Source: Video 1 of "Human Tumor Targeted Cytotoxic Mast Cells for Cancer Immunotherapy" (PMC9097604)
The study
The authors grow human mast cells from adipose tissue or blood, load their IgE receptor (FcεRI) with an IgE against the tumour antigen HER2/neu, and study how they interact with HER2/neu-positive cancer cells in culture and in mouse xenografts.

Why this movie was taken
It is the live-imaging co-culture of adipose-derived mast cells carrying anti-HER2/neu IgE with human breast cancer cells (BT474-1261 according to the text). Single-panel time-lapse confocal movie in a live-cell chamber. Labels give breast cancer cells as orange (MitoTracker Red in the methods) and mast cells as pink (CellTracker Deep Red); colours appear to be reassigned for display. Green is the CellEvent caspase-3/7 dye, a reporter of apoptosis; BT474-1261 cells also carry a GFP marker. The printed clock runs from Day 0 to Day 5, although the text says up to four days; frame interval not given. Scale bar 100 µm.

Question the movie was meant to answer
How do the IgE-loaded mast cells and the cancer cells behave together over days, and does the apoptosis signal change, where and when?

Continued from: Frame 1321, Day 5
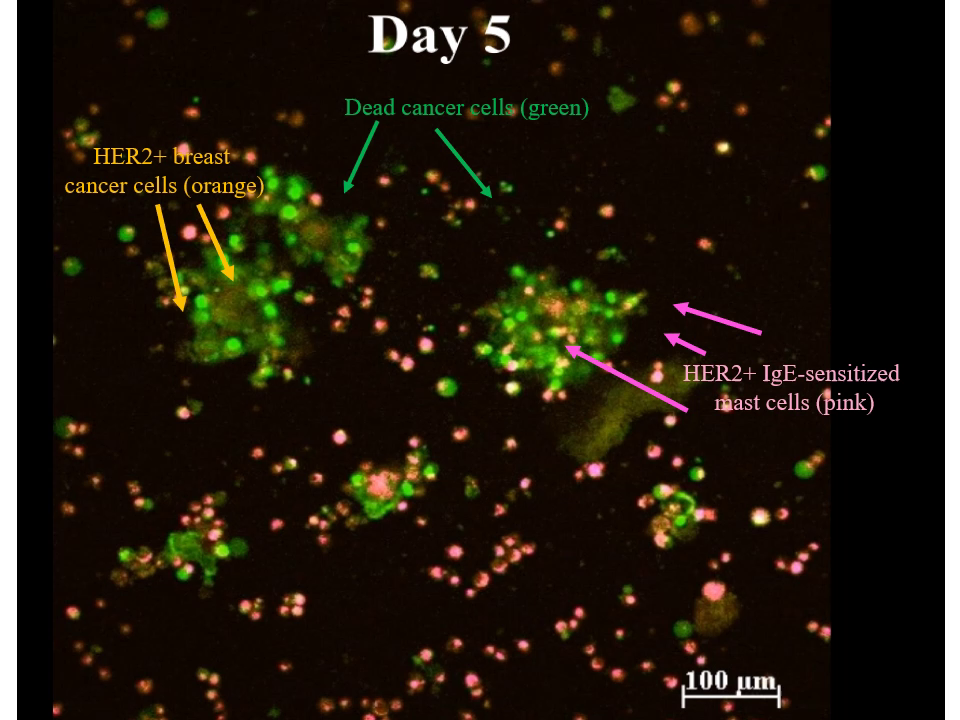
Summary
Mast cells armed with anti-HER2/neu IgE should be triggered when dense HER2 on tumour cells crosslinks FcεRI, releasing granule contents and TNF. The movie shows the cells' behaviour but not that signalling. At Day 0 the cancer cells form cohesive epithelial islands with MitoTracker around dark nuclei and no nuclear caspase-3/7 signal. By Day 1 they have spread, merged and pulled their margins taut; a few scattered mast-labelled cells balloon with green-positive signal, and then the first compact caspase signals appear at a notch, along margins and inside the largest island. By the end of Day 2 signals multiply at the edges, and the largest island has already lost roughly a quarter of its footprint, before much of its rim is caspase-positive. On Days 3 and 4 signals line most margins, and the right-hand island loses nearly 40% of its footprint, probably because rim cells lose adhesion and residual tension draws the rest inward. By Day 5 the largest island has split into two bridged lobes, the right-hand island is a compact, largely caspase-positive mass, and small islands are ragged. Round, probable mast cells remain beside many dying areas, mostly nearly stationary.

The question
The movie answers this partly. It clearly shows apoptosis signal rising from almost none at Day 0, through a few edge sites on Day 1, to most margins on Day 4 and much of the remaining tissue on Day 5. Mast cells lie against or near the islands throughout, but no mass recruitment, degranulation or stepwise contact-then-death sequence is resolved. GFP blurs the diffuse green-channel signal, mast cell label also appears inside islands, some mast-labelled cells turn green-positive themselves, and gain jumps limit quantification. Without tumour-only, unarmed or irrelevant-IgE controls, the movie cannot attribute death to IgE-armed mast cells. In related work, adipose mast cells with nonspecific IgE killed no SK-BR-3 cells, and blocking TNF reduced killing by mast cell supernatant (PMC6387946); HER2-IgE mast cells also passed tryptase and TNF into BT-474 cells (PMC9220880).

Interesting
Death starts mainly at island rims. At the end of Day 3 about 15% of the largest island's outer 20 µm is caspase-positive against about 4% of its interior, and the interior catches up only late on Day 4. Rim cells may be more exposed to mast cells, or dying cells may be extruded outward. I am confident of the pattern, not the cause. Tracking nuclei in z-stacks, with TNF blockade or a transwell separating the populations, would distinguish these.

Many scattered cells are spiky or spindle-shaped late on Day 0, but by Day 2 most are round again. Mast cells may round up after activation or stress, or adherent stromal cells from the adipose preparation may be lost. I am moderately sure of the change, unsure of identity. Staining for KIT, tryptase and fibroblast markers, plus mast-cell-only cultures, would test this.

Mast-labelled cells repeatedly swell into green-positive spheres about 15–24 µm across, from Day 1 and most often on Days 4 and 5; most of those followed to the end then collapse abruptly to small labelled remnants. This suggests mast cells die too, by apoptosis passing into secondary necrosis. Confidence is moderate to good, since a few such cells keep their size and adherent debris could mimic some. A membrane-integrity dye, GFP-free tumour cells and mast cells cultured alone would help.

